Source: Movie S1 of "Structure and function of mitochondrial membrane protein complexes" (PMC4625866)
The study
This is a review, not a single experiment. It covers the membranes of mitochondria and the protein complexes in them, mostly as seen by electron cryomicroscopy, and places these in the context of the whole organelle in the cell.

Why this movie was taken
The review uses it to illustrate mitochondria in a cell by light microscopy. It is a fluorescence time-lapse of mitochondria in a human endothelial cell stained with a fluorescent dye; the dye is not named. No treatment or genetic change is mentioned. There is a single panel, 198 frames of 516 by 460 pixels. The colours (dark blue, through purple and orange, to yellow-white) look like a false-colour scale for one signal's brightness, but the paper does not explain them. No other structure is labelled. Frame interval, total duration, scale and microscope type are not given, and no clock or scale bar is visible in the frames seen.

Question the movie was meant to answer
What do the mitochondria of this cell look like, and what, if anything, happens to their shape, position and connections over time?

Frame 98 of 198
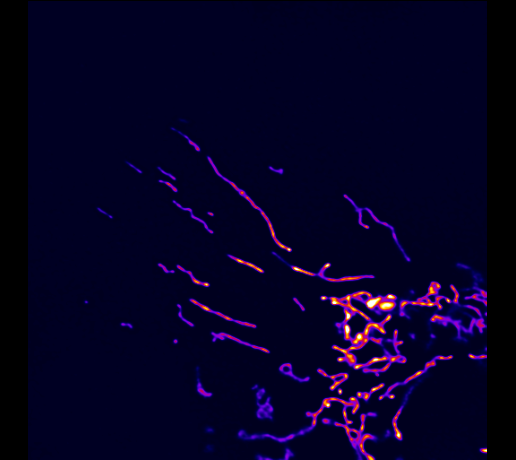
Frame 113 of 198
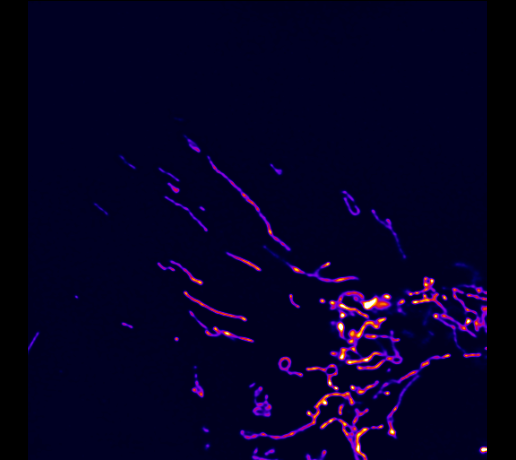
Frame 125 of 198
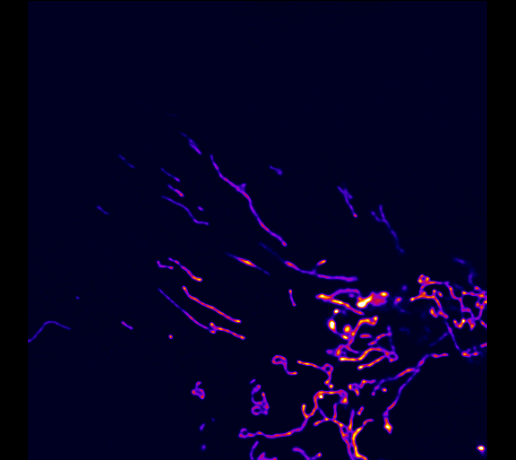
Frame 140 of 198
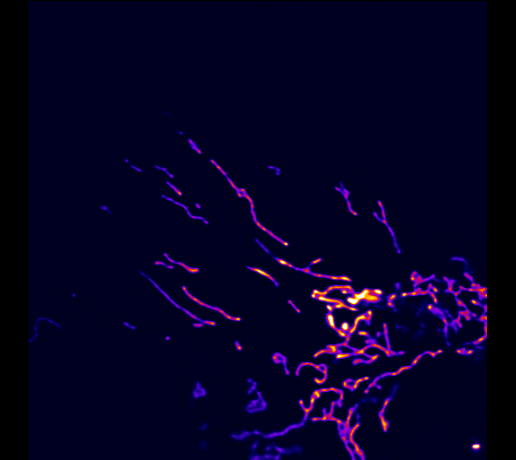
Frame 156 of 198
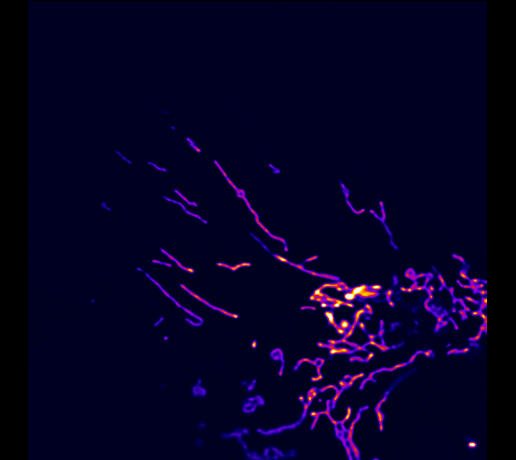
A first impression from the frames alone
A mitochondrion reversibly concentrates its stain in a central body with thin strands at both ends. Seen: a fairly even thread becomes a thick bright middle with a thin strand on each side by about frame 125. By 136 it is a compact, very bright rod near one end with an inner strand reaching a neighbour, and it then relaxes to an evenly stained, curved rod that later lengthens. Inference: stretching seems to move material into the middle without lasting division, so strong thinning need not commit a mitochondrion to fission. That is useful because thinning is the main fission evidence elsewhere in this movie. Opposed motor pull is likely. A pearling-like instability driven by membrane tension, or a brief osmotic or potential change, could also make a bulb with thin strands.

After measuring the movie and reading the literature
Stretched mitochondrion gathers into a blob, then recovers
Once, in one cell, a thread-shaped mitochondrion thinned to fine strands at both ends while its stain gathered into a bright middle, and then became an even, undivided thread again.

The event is real, but it is a single event: one thread of 17 that could be tracked, in one cell. Two tests went against the broader reading. The thread's total signal is not constant, and stretching does not generally gather stain. The cause could not be tested, because motors, microtubules, membranes and depth were not imaged.

What is seen is clear. Until about frame 120 an isolated thread is fairly even and about 40 pixels long. It then straightens and lengthens to 52 pixels by frame 127. Signal per unit length in the middle doubles, from 336-425 to about 800, while the arms fall to about 36. The brightest 12 pixels go from about 40% to 78% of the signal. Length and concentration rise and fall together, and the arms refill by frames 132-134.

A second episode differs. The thread swings toward a short neighbour, compacts to about 22-25 pixels with a faint strand reaching it, and returns. Here concentration goes with shortening. From about frame 142 it is even again, and it is one piece at frame 198.

Total signal dips 15-20% in the first phase and ends above its starting level, even relative to the whole field. The touched neighbour did not supply the extra stain. Clipped faint signal or slight defocus may explain the dip, and a dye response may contribute. None of these alone readily makes the middle brighten twofold as both ends dim; the strands stay narrow and a nearby filament is unchanged.

The best account of phase one is that both ends were pulled into thin tubules while content collected in the middle. That is an inference from lengthening, straightening and movement. Pearling is the main rival, though one body without periodic beads fits less well. Phase two is less certain and could include contraction or folding.

Across the movie, 15 of 17 tracks show concentration falling as length grows, and the two exceptions are weak. So there is no general rule.

The source review uses the movie only for fission and fusion, and the figures viewed do not show it. The nearest work opened, PMC10998583, already describes thin tubules drawn from a rounding body that may retract instead of dividing; motor-driven tubules and reversible pearling are also known. What remains is the two-sided form with measured refilling, seen once. It shows that strong thinning need not end in division here; how often it does not was not counted.

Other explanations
1. Tension-driven pearling. For: bulb, thin arms, reversible. Against: one body, no periodic beads; lengthening and translation. Pulling raises tension, so both can act. As sole cause about 18%.

2. Osmotic or calcium swelling, or active contraction. For: phase 2 concentrates while shortening, and the total ends above its start. Against in phase 1: the thread lengthens and total falls. About 10% for phase 1, about 30% for phase 2.

3. Potential change of a potential-sensitive dye. For: dye unnamed; total varies, and is 12% higher after than before relative to the field. Against as the cause of the pattern: total is lowest when the peak is near its highest, and ends dim while the middle brightens. About 3% as sole cause; a contribution to the total is open.

4. Strands only out of focus. For: 15-20% lower total, no depth data. Against: strands stay 2.5-3 px wide, both ends would have to defocus while the middle brightens twofold, nearby filament keeps its area. About 7% as sole cause; partial contribution is likely.

5. Folding or overlap. Against in phase 1: end-to-end length grows. Open in phase 2. About 5% and 20%.

6. Uptake of stain from the touched rod. Against: the rod's signal is unchanged.

7. Saturation or repeated frames. Phase-1 peak 231 of 255, no near-zero frame difference. Excluded for phase 1; phase 2 reaches 250 and is near the ceiling.

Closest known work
Papers were read by keyword passages, not whole.

PMC10998583 (opened), nearest: spontaneous thin tubules pulled from mitochondria, body rounding as the tubule drags membrane at constant volume, and retrieval instead of division as one outcome. Same: thin strand plus thick body, reversal, proposed pull. Left as new: both ends of an even thread thinning together, with the gathering and refill measured, in one event.

PMC7478960 (opened): thin tubules extended and retracted by KIF5B along microtubules at ER contacts. Differs: nucleoid transport; no two-sided gathering in the passages read.

PMC10215794 (opened): review of extending and retracting extensions (about 80-200 nm) and transient tubular connections; covers the strand that reached the neighbour.

PMC13627768 (opened): review of reversible, continuous pearling. Differs: periodic or semiperiodic swellings.

PMC11853634 (search opening only): pearl-necklace shape from phototoxicity.

Bereiter-Hahn and Vöth 1994, on mitochondrial shape changes, is likely relevant but seen only as a citation and not read, so an earlier description is possible.

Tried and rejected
Search for a body with thin arms on both sides: 1,240 object-frames gave 12 hits; 9 are this thread at f123-131 (positive control). The other three: ordinary rods beside dim material at f2 and f26, and a ring-bearing mitochondrion with short tails for about a frame at f118. Branched and networked objects are missed; a branched neighbour near (300,268) shows a brighter body with a thin arm over many frames.

Length against concentration in 17 tracks: 15 negative, 2 weakly positive; no general rule. An upper-left thread reached 76% in 12 px at f108, but at one end, while shorter.

Exact conservation of signal: not met, raw or field-normalised. Transfer from the touched rod: not supported. No clock or scale, so no speeds or true widths.

